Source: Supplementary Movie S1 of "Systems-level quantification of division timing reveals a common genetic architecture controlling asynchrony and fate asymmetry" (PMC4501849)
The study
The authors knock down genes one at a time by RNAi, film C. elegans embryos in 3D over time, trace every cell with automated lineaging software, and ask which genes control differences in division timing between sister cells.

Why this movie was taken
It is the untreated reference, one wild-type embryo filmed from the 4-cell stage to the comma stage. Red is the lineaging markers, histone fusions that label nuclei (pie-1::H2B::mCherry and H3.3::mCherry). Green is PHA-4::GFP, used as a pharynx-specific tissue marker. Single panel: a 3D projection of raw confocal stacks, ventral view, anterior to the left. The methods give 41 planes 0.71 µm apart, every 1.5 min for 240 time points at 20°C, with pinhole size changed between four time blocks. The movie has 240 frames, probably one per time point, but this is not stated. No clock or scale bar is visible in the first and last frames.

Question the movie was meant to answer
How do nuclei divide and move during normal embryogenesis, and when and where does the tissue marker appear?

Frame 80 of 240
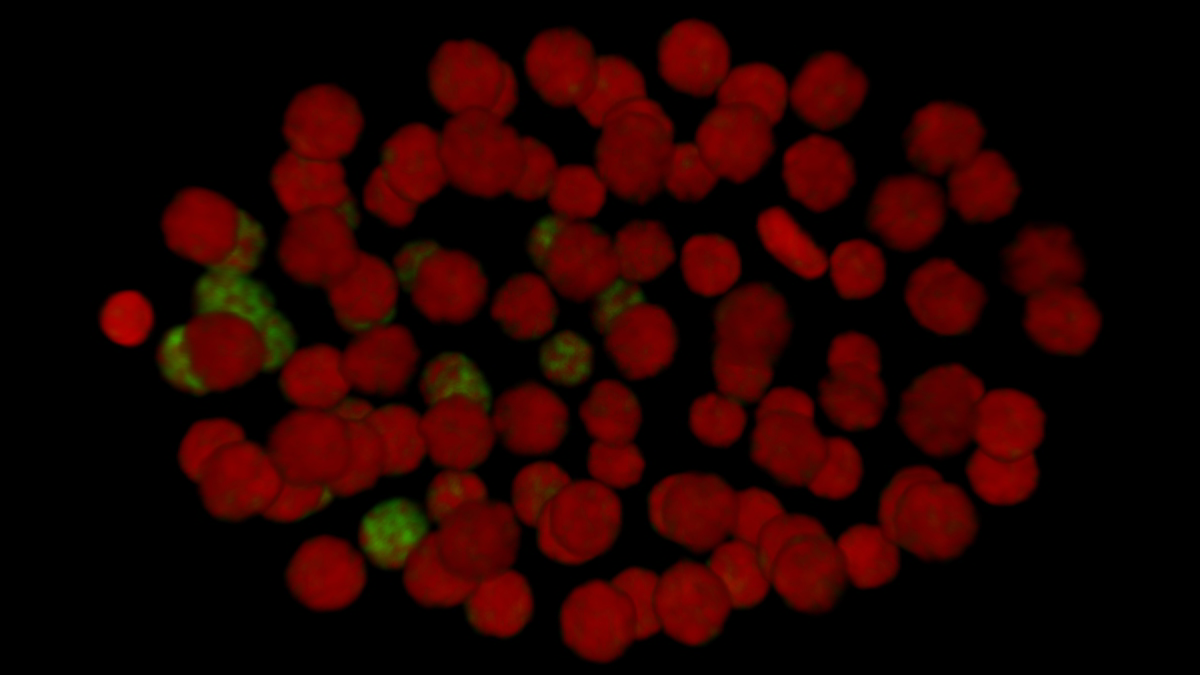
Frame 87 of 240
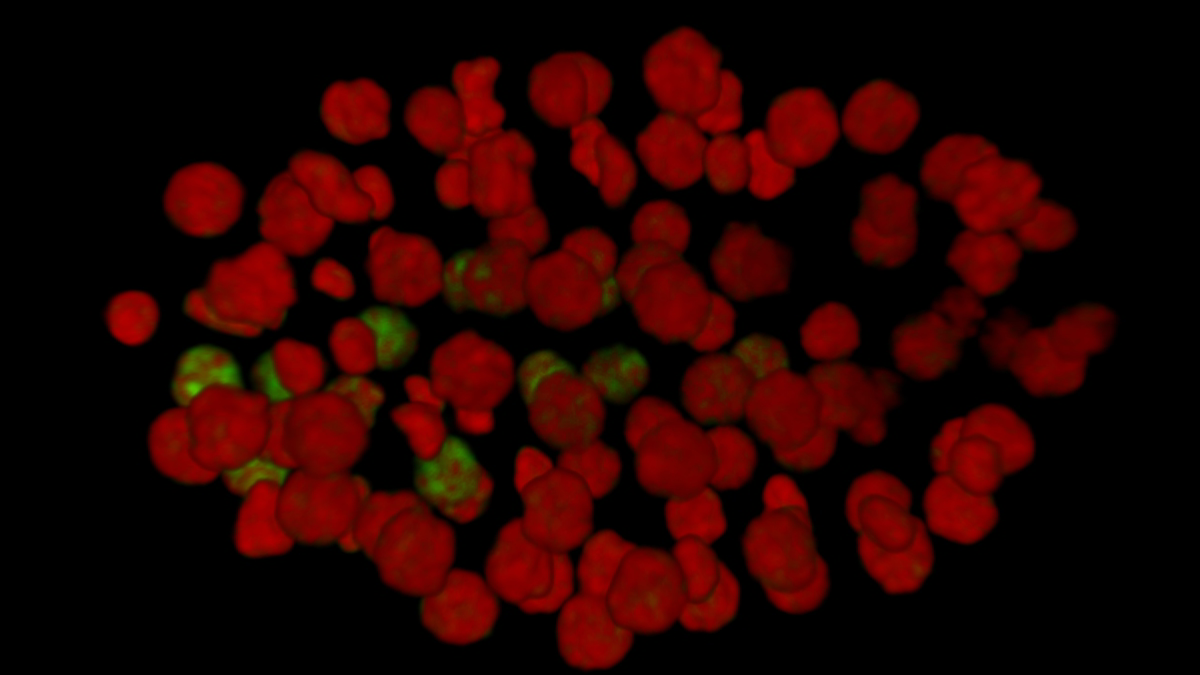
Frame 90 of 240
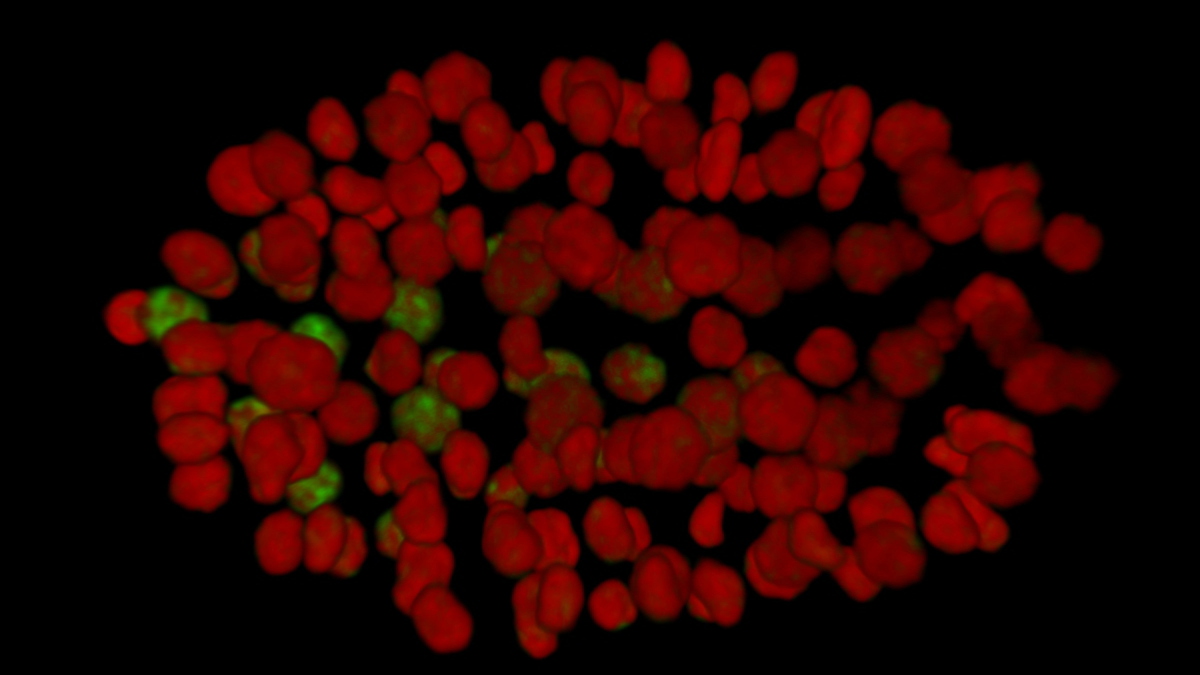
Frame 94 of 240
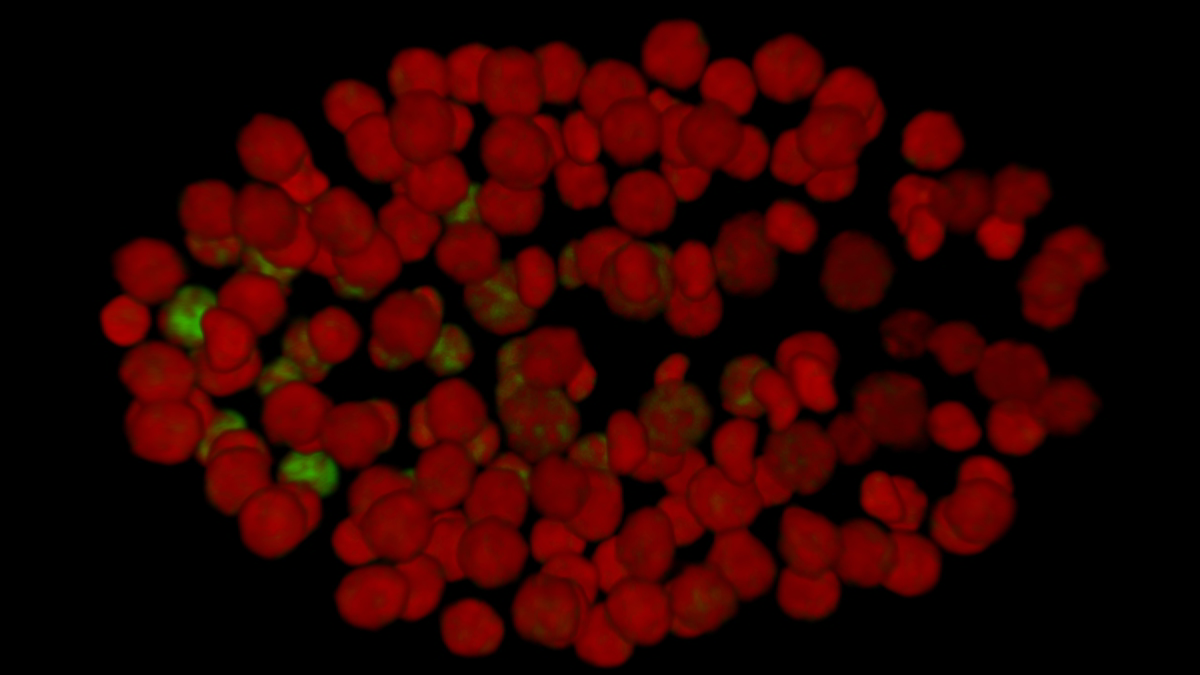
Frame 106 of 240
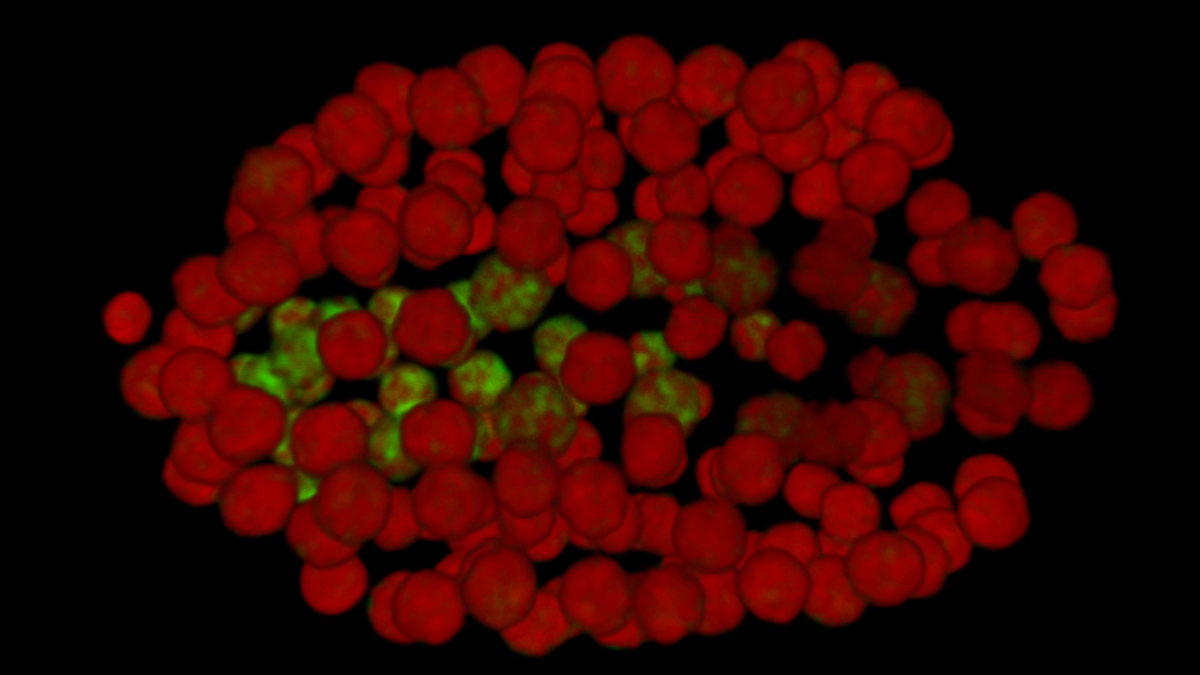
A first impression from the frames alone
The same rear, one-sided gut precursor seems to divide last in two successive E rounds. At frame 76 three large central nuclei, probably E cells, are condensing, while the rear one on the upper flank is still large and smooth. A plate is there at frame 80, about four frames later. At the next E round, frame 131 shows the rear upper PHA-4::GFP nucleus still large while nearly all other gut precursors have been replaced by small daughters. This may be a left-right timing difference between equivalent E cells that is inherited through one cycle, rather than random jitter. The study asks about division-timing differences between sisters, and left-right homologues in a supposedly symmetric organ are a related case. Lineage identity and continuity between the two laggards are inferred from position only.

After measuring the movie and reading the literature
Two mirror-image gut cells fall out of step
In the one normal worm embryo filmed, one of two mirror-image rear gut precursors divides about 4.5 minutes after the other and both of its daughters are still 4.5-6 minutes behind their counterparts, but the authors' averages over 91 embryos show no consistent delay on that side, so this is probably ordinary embryo-to-embryo variation.

What is missing comes first: I had one embryo and no per-embryo lineage table, so neither the cause of the lag nor its inheritance as a rule could be tested.

The worm gut comes from one cell, E, whose descendants form paired left and right rows. The first reader saw the rear upper member divide last in two successive rounds. In the pixels this holds, in 1 of 1 embryo.

The rear E2 cell produces an upper and a lower daughter at frame 49. The lower one is in metaphase at 77 together with the two forward E4 cells; the upper is a plate only at 80. A bright neighbour, probably P4, divides earlier, at 74-75. One daughter of the late plate can be followed to the rear upper PHA-4::GFP nucleus; its sister was partly hidden, and the lower pair is assigned by position. In the next round rear lower enters mitosis at 129 and rear upper at 133; the pair in front at 126 and 129. Both daughters (2 of 2) are thus 3-4 frames behind, as at birth, with nearly equal intervals: 49 and 53 frames above, 49 and 52 below. Posterior-last within each sister pair is normal (Table S6).

Is this a left-right rule? The evidence is against it. The forward upper E8 cell is about four frames early, not late. In the mean of 91 embryos Ep's daughters divide together, and the right cells are later by 3-4 min in the next round (digitised). The single tree in Figure 3A also has right later. The legend makes our late flank the left; AB sister positions agree (inferred). A mirrored view would fit the E8 sign but not the E4 lag.

Three results weaken even a simple 'inherited delay'. The mean gap grows in the second cycle, so equal intervals are not typical. In Figure 3A one daughter pair keeps the gap and the other widens it. Here the forward pair opened its gap in the second cycle. Moreover, the upper cell may not be the odd one: Ep cells normally divide about 5 min after Ea cells, as it does, whereas the lower one divided with them.

A left-sided Notch signal acts here (PMC4817974), but no test connects it to timing. I conclude that this is most likely ordinary variation in the most variable lineage plotted. What is left as new is one embryo's uncorrected gap. The authors' 91 lineages could decide whether such gaps correlate between mother and daughters.

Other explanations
(1) Mirrored projection, upper = right: then the sign agrees with the mean for Ep's daughters at E8 (+3 to 4 min). Against: the mean E4 lag is 0; the forward pair would reverse its mean; legend. About 15%.
(2) Fixed left delay, for example left-sided LIN-12/Notch to REF-1 at E4-early E8 (PMC4817974). For: stage, and side if upper = left. Against: no left delay in the 91-embryo mean; forward upper cell is early. Not tested by perturbation here. About 5%.
(3) Local effect on one rear cell (volume, contact with P4 or its daughters). Not tested: no membranes or depth. It would be a cause of the variation, not a separate outcome. 
(4) Frame-80 plate is not an E cell, or a swap during overlap at 54-57. Against: the bright neighbour divides at 74-75 and a daughter of the plate becomes GFP-positive in the gut row. About 7%.
(5) Imaging or display artefact. Against: red plates and green dispersal agree; no repeated frames. About 1-3%.

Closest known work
Nearest: PMC4501849 (source, opened). Same cells and strain type, mean timing, SD and anterior-posterior sister asynchrony. Left as new: only that one embryo keeps a rear left-right gap over two rounds. PMC4817974 (opened, passages): left-sided LIN-12/Notch/REF-1 at E4-E8, later asymmetric packing and rotation; the passages read gave no division-timing difference. PMC4152275 (opened, passages): long Ea/Ep cycles through wee-1.1, not left-right. PMC10763962, PMC10070942 (abstracts in search only): variability of lineages and cell form. Searches 23, 24, 28, 34, 35 showed no title or abstract opening reporting this lag; that is not proof of absence.

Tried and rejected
P4 as the frame-80 plate (its bright neighbour divides at 74-75). Extra slowing in the second cycle (intervals equal to 0-1 frame). Delay of the whole upper flank (forward upper E8 cell early). Duplicate frames or gain step as cause. Replication in Movie S2 (cells not named). The green disc measure fails where red nuclei cover the gut, so the covered second-from-rear upper cell is timed from images only. The first-row E8 pair at the front was not timed on the upper side. Not run or not possible: correlation over embryos, perturbation, depth, volume.

